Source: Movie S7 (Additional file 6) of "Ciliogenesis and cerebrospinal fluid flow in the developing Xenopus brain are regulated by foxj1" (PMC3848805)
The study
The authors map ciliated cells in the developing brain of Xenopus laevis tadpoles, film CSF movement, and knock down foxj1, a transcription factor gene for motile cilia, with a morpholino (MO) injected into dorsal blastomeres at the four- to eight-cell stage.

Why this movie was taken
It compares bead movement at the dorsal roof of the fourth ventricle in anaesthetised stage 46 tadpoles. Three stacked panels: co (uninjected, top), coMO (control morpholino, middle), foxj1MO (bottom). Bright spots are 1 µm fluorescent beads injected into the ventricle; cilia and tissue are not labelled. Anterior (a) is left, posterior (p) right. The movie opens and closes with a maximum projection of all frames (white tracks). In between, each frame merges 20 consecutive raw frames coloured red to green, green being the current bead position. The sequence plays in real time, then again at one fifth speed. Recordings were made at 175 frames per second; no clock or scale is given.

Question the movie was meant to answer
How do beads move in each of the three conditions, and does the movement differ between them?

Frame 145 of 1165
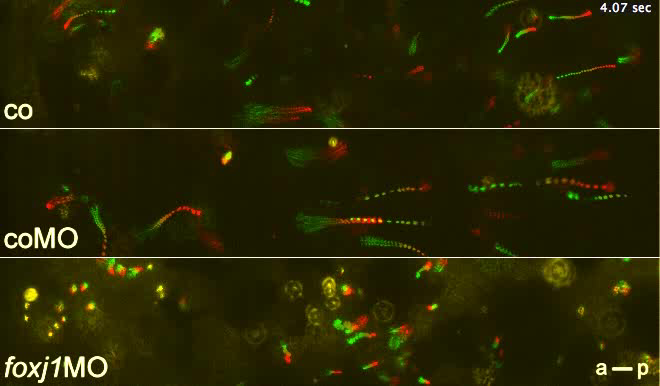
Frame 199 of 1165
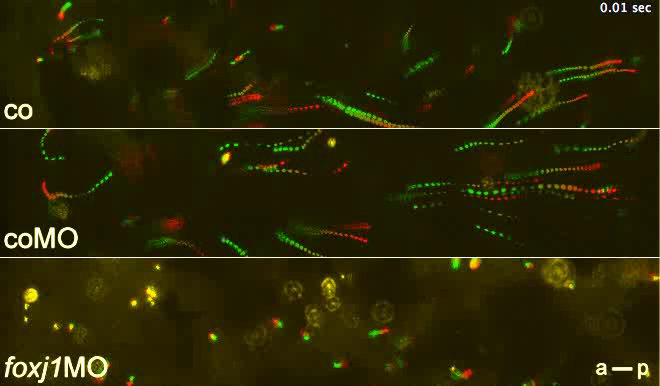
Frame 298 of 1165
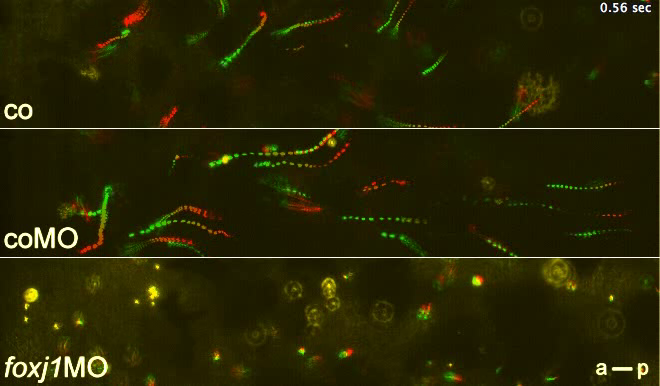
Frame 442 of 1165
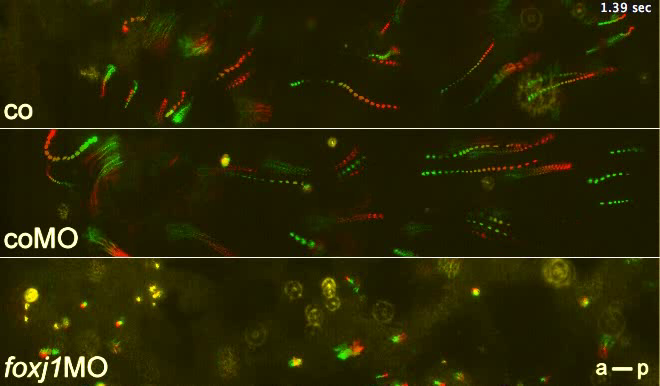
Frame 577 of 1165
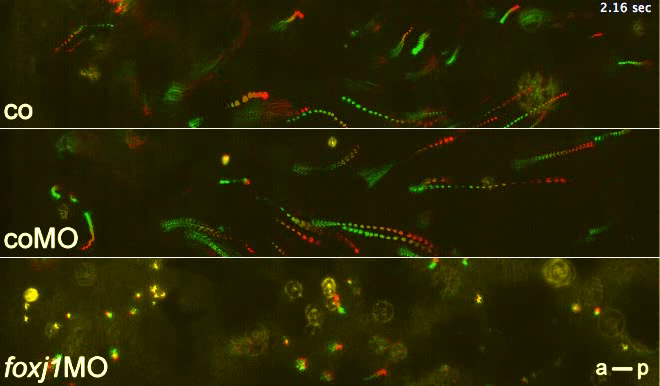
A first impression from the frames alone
The fast roof stream may leave the roof plane as it enters the anterior turn. Seen: several bead tracks are compact at their older end and spread into parallel speckled strands at their newest end, repeatedly just behind or within the anterior turn (control morphant at 0.56, 2.29, 4.07, 4.55 and 5.32 s; uninjected at about 3.98 s). Fanning like this fits one bead losing focus while moving. Inference: CSF gains a depth component there, so the apparently flat vortex may be a slice through a helical or overturning flow linking the roof to deeper fluid. Not every track fans out, and a tilted roof or focal plane could give the same bias.

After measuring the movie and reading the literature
Beads blur as they travel, not only at the turn
In two control tadpoles, beads streaming under the hindbrain roof more often ended their short tracks as a fan of blur than began that way, so they probably shift in depth relative to the focus, but this happens along much of the roof and not just at the front turn, and the downward turn itself is already in the source paper.

Tests that the depth claim needs and that cannot be run here come first: there is no calibration of blur to depth, no sign of blur, and no volumetric tracking. The movie cannot show whether beads rise or sink.

Cilia on the hindbrain roof drive fluid forward. The first reader saw beads whose tracks start compact and end as fans near the front turn. My first report denied a bias, using an automatic width tracker. Checked against fans visible by eye, that tracker failed on several of them, so I withdrew it and scored fans blind, with colours swapped and images mirrored at random.

The newest end was the fanned one in 20 of 25 control-morphant and 13 of 13 uninjected fans. Other frames, rebuilt so red and green come from the same slices, gave 13 of 15 and 5 of 6, the last too few to be significant. At the turn the counts were 13 of 17 and 10 of 10. These are fans in two animals, scored by one reader; some beads may recur between rounds.

The observation therefore stands, with two changes. Fans are not confined to the turn: most in round 1 lay in the mid-roof (16 of 21 and 11 of 11 newest-end). And the uninjected animal shows them at least as clearly.

Movement relative to focus is the likeliest cause. Pigment-like gaps do not explain it, because fan ends lie no closer to them than other track ends. A simple front-to-back tilt is disfavoured in the uninjected animal, where beads fan both going forward in the mid-roof and coming back at the turn (9 of 9), but in the control morphant returning beads split 5 to 3, and a tilt fit there was significant. Sideways tilt or roof curvature remains open. Results against me include the tracker's lack of overall bias, its 10 narrowing against 1 widening at control-morphant entry, and 54 against 27 in the S5 roof plane. S5 was too crowded for blind scoring, so no other movie repeats the bias.

The larger inference is already known. The source paper says beads are propelled downward near the rostral end and return along the ventral midline. In S5 my tracking finds 75% of roof-plane tracks moving forward, then 43%, 1%, 2% and 0% deeper (direction only). PMC3350447 and PMC6470164 describe the same circulation from beads and side-view imaging.

What is left is modest: a distributed depth component along the roof, possibly helical, that a z-calibrated recording could confirm or dismiss.

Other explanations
1. Tilted or curved focal plane or roof: about 25%. For: coMO front region fits a uniform gradient (63 beads, R2 0.13, p=0.012) and local width maps partly predict change (rho 0.24-0.35). Against: co shows no such gradient (R2 0.000, p=0.996) and fans in both directions of travel. The gradient fits use the unvalidated tracker.
2. Dark pigment-like patches degrading the image: about 5%. Fan ends are no nearer dark gaps than ordinary newest ends (co 14.5 vs 15.0 px, P=0.46; coMO 14.0 vs 13.4, P=0.71).
3. Colour or compression artefact, or scorer bias: about 5%. Colour-symmetric rebuild keeps the bias in coMO (13 of 15); co 5 of 6 is too few. Scored fan colours were balanced (18 orange, 20 blue). A second scorer was not available.
4. Different blur above and below focus (smooth smear versus speckled disc), making only exits look like fans: not excluded. Red smears before compact segments exist (frame 1131). It would still need beads to cross focus in a preferred direction or along a tilt.

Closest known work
PMC3848805 (source, passages opened): states the descent at the rostral end; nothing on bead blur.
PMC3350447 (passages opened): beads in albino Xenopus; fourth-ventricle flow anterior dorsally and posterior ventrally, rising along walls. No bead-width analysis.
PMC6470164 (passages opened): mid-sagittal OCT side view in Xenopus tropicalis; counter-rotating fields FF4 and FF5 in the fourth ventricle.
PMC7731788 (passages opened): same five flow fields at stage 46.
Left as new: only the asymmetric fanning along the roof in single-plane footage, with cause unproven.

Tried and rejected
Automatic width trackers: failed the positive control, so their nulls are withdrawn. Their results against my present reading: no overall bias; coMO entry 10 narrowing vs 1 widening (p=0.012), track-level CI -0.47 to -0.08; co posterior roof beads net narrowing, 28 vs 11, but 14 vs 9, p=0.41, by the other method; S5 roof plane 54 narrowing vs 27 widening of 154 (p=0.004), x<160 anterior-bound 9 vs 7 of 32. foxj1MO 7 widening vs 3 narrowing of 25 (not significant). Through-focus profiles at entry: 0 of 21 and 1 of 18 beads, unreliable for the same reason. Green/red width control on compact beads: no bias, but it did not cover faint fans, hence round 2. Integrated signal versus width: threshold-biased, unused. Tracker-based dark-patch test: positive within-bead rho, unused. S5 blind scoring: too crowded. A check was a syntax error.

